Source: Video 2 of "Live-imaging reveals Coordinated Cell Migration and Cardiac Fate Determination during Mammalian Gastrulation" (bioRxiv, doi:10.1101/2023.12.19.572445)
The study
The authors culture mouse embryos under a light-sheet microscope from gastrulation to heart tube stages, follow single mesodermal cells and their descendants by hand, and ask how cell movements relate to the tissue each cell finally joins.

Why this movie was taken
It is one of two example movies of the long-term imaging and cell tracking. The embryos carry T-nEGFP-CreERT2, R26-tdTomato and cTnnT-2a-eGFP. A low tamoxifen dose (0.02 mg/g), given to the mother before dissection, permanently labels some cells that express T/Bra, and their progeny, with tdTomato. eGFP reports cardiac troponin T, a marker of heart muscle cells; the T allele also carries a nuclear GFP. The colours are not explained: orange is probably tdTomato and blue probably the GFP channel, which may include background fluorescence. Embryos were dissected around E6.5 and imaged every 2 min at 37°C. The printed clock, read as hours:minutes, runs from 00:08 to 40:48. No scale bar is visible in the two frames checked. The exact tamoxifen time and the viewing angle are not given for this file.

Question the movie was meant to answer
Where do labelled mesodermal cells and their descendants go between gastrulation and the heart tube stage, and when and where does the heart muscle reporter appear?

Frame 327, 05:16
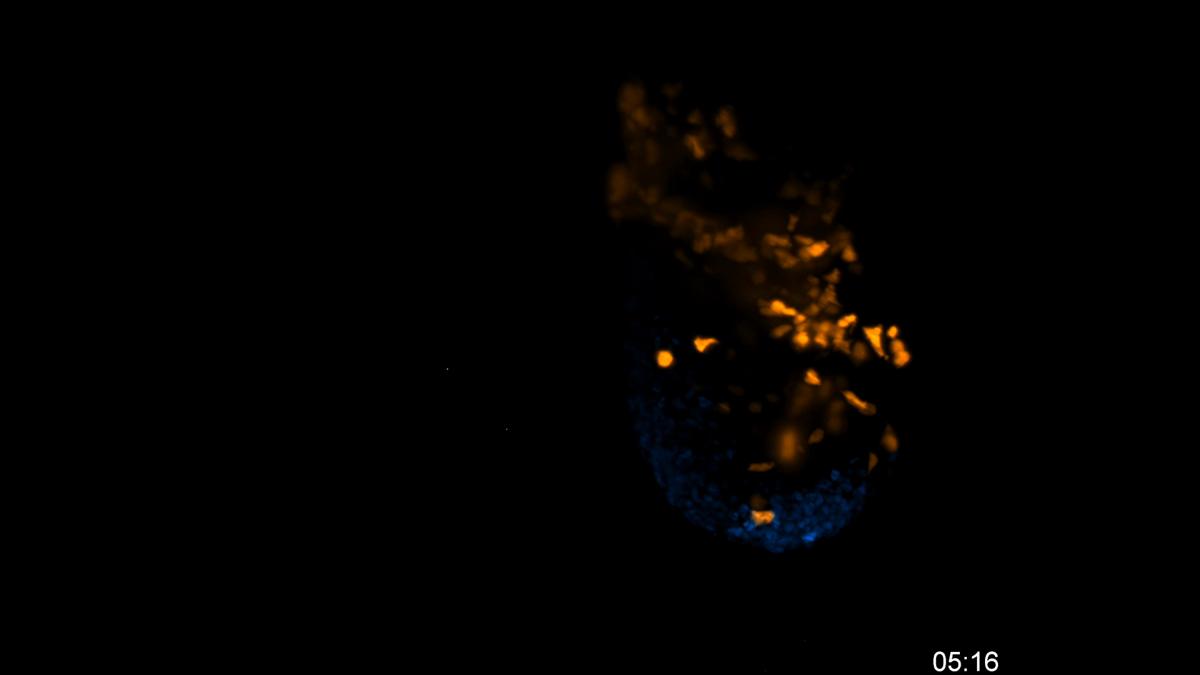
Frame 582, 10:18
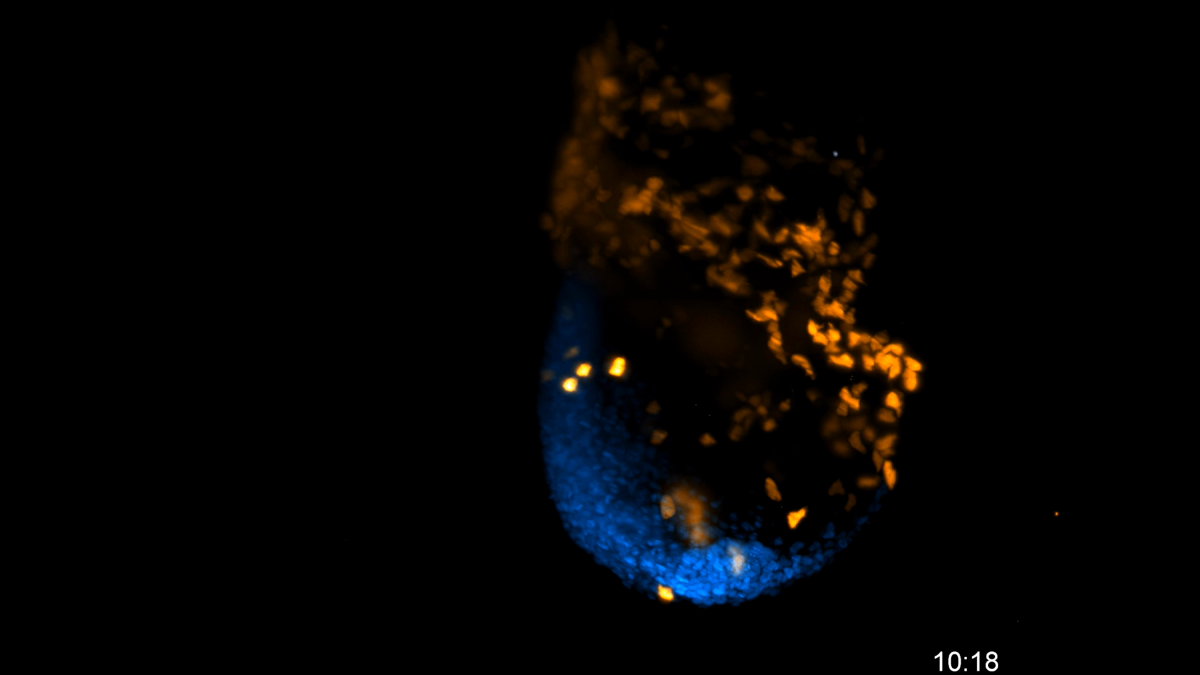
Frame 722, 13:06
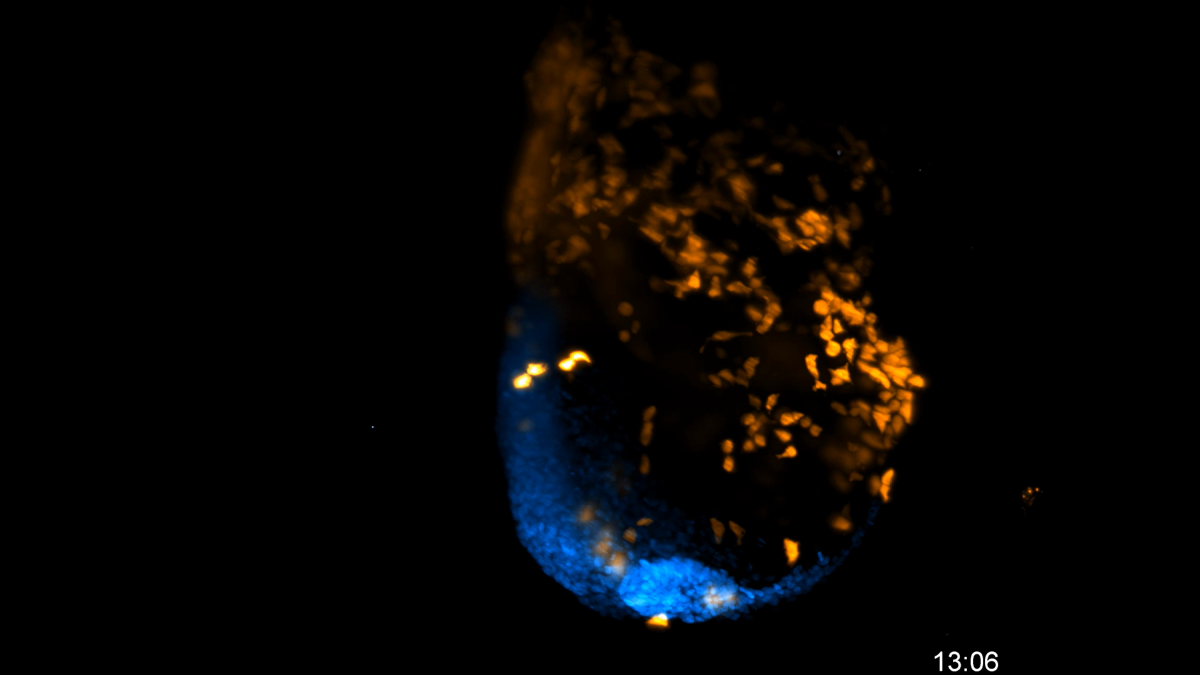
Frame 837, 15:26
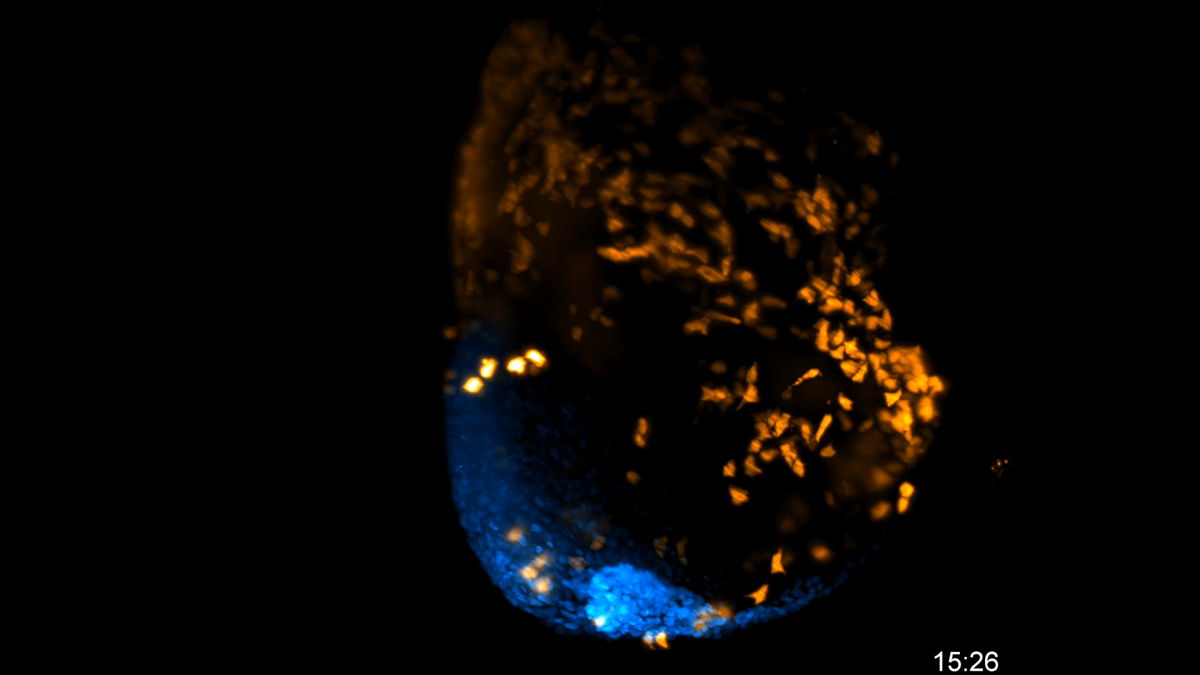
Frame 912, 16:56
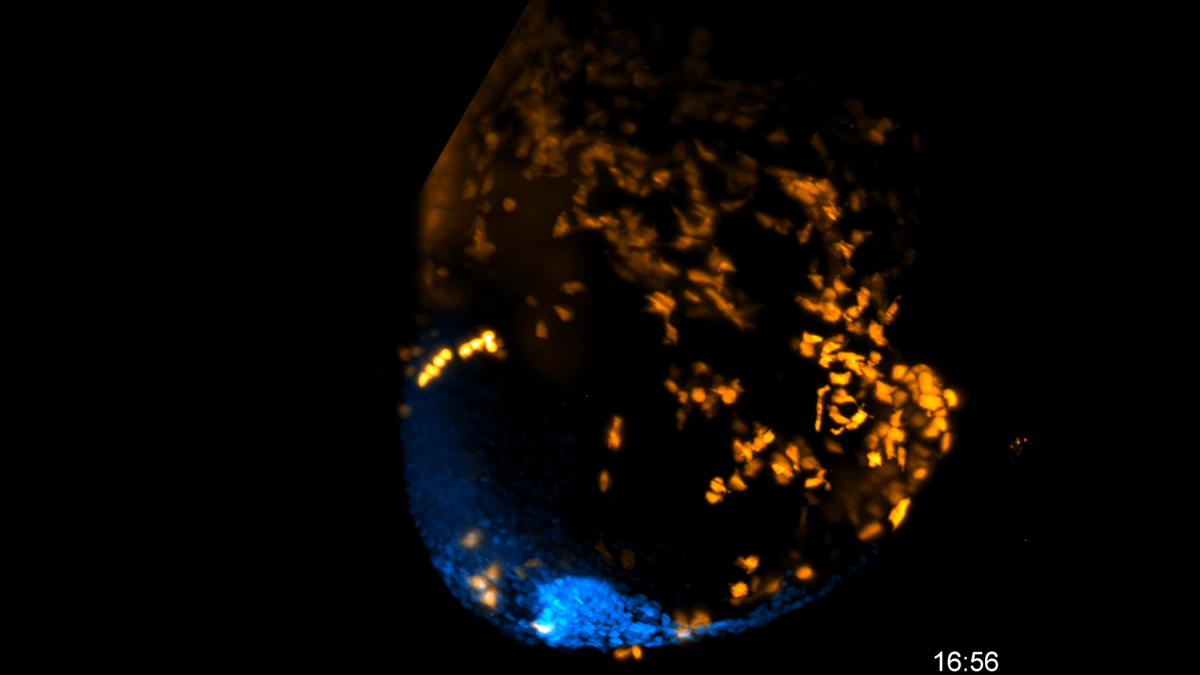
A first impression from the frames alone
A very bright, compact posterior family divides almost in step and stays together while other mesoderm disperses. Seen: two neighbouring founder cells each divide at about 06:25-06:50 and again at about 16:10-17:05. This gives a cycle of roughly 9-10.5 h. The progeny stay packed at the border until 23:50, while wing and anterior sisters part within hours. These cells also stay among the brightest tdTomato cells. Known: the proximal posterior border holds the allantois base and the primordial germ cell precursors, and cells there can express T. Inference: this may be a retained niche population (germ cell precursors, allantois-base progenitors or extraembryonic-border mesoderm) with its own adhesion and cell-cycle behaviour. High tdTomato could reflect early recombination or slow cycling.

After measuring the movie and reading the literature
Bright posterior cell row is probably outer-layer endoderm
In one mouse embryo, two very bright cells at the back divide nearly in step and their eight descendants stay together, and the timing matches two cell families the authors had already drawn as endoderm, so a special germ-cell or allantois niche is unlikely.

Untested first: there is no marker stain, no 3D section, and no key linking the published trees to cells in the movie. Identity below is therefore inferred.

The behaviour is real, in two founders of one embryo. Two labelled cells sit side by side near the proximal posterior border from the first hour. They divide at about 6.45 and 6.75 h; their four daughters divide at about 16.2, 16.2, 16.85 and 16.95 h, giving second cycles of 9.4-10.4 h. The eight descendants form a row that lengthens from 76 to 114 px. Pairs elsewhere part more often: after three hours 34-47% are over 30 px apart, against 11% here. By four hours the contrast is weak (22% against 38-41%, only nine family pairs), and all this is 2D.

The brightness claim needs limits. These cells were not the brightest at first. For a period around 12-18 h they alone, leaving aside the node, reached the white end of the display; later others did too. Blue inside them appears as the orange display saturates, so it is not evidence of T reporter expression.

The strongest clue to identity is in the source paper. Figure 3A draws two Movie 2 trees above an 'Endoderm' bar, dividing at about 6.6 and 7.0 h and then at 16.4 and 17.0 h in each tree. Six of six divisions agree with mine within about 0.25 h, and branch ends roughly fit the times at which the row leaves the imaged volume. The match is by time, not position.

Video 1 is consistent. Two bright compact groups lie on the outer contour, away from the proximal posterior border, and the lower one stays one block for 16 h before lengthening into a chain. Other bright cells there are not on the contour, so brightness alone does not mark this layer. In Video 2 one cell that reached the contour had parted from its sister, and the founders at times show protrusions. These count against a simple passive-sheet account.

Earlier imaging shows visceral endoderm as an intact sheet with little mixing over the extraembryonic region, which makes cohesion ordinary for endoderm. Extraembryonic mesoderm fits poorly, being the most dispersed fate in the paper. A germ cell identity has no direct support. Open points: visceral or definitive endoderm, whether the founders are sisters, what holds the row together, and its fate after the crop. Several figures and supplements were not opened. The families are most likely already plotted by the authors.

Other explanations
1. Allantois-base or extraembryonic mesoderm (about 0.05). For: border position. Against: the paper finds ExEm the most dispersed fate; ExEm trees shown for Movie 2 mostly cycle faster, about 6-8 h.
2. Primordial germ cell precursors (about 0.03). For: proximal posterior position, compactness. Against: division times match the endoderm trees; no marker tested.
3. Primitive-streak epiblast or ectoderm held in its own sheet (about 0.02). For: adjoins the T reporter domain, some protrusive shapes. Against: endoderm trees; blue inside the cells is explained by display overflow.
4. Pure projection, saturation or drift artefact (below 0.01). Saturation makes the white/blue look, but the divisions and counts are clear.

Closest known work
Nearest: the source preprint itself (opened in passages and six figures): same embryo, time-matched lineages already classed as endoderm. What is left as new is only the description of their cohesion and near-synchrony, in 2 founders.
PMC3274502 (opened in passages): visceral endoderm stays an intact one-layer epithelium; the part over extraembryonic ectoderm is relatively static with little mixing, while that over the epiblast intercalates. Same: cohesive outer sheet near this border. Different: 5.5 dpc, anterior migration, no T lineage label.
Not opened, search entries only: PMC6553843 (concerted divisions in visceral endoderm), PMC5450328 (live Hex-tdTomato endoderm), PMC2231376 (germ cell precursors in proximal posterior epiblast).

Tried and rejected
The first automatic cluster tracker jumped to the anterior clump and was discarded; positions were re-anchored by hand. Apparent T-GFP in the family tracked green saturation and was rejected as evidence. The idea that a posterior border position is needed for cohesion does not fit 2 groups in Video 1. The distal outer cell in Video 2 was tried as a cohesion control and failed, since its sister moved away. Synchrony was not tested statistically. The Movie 1 endoderm trees were not matched to the Video 1 groups.

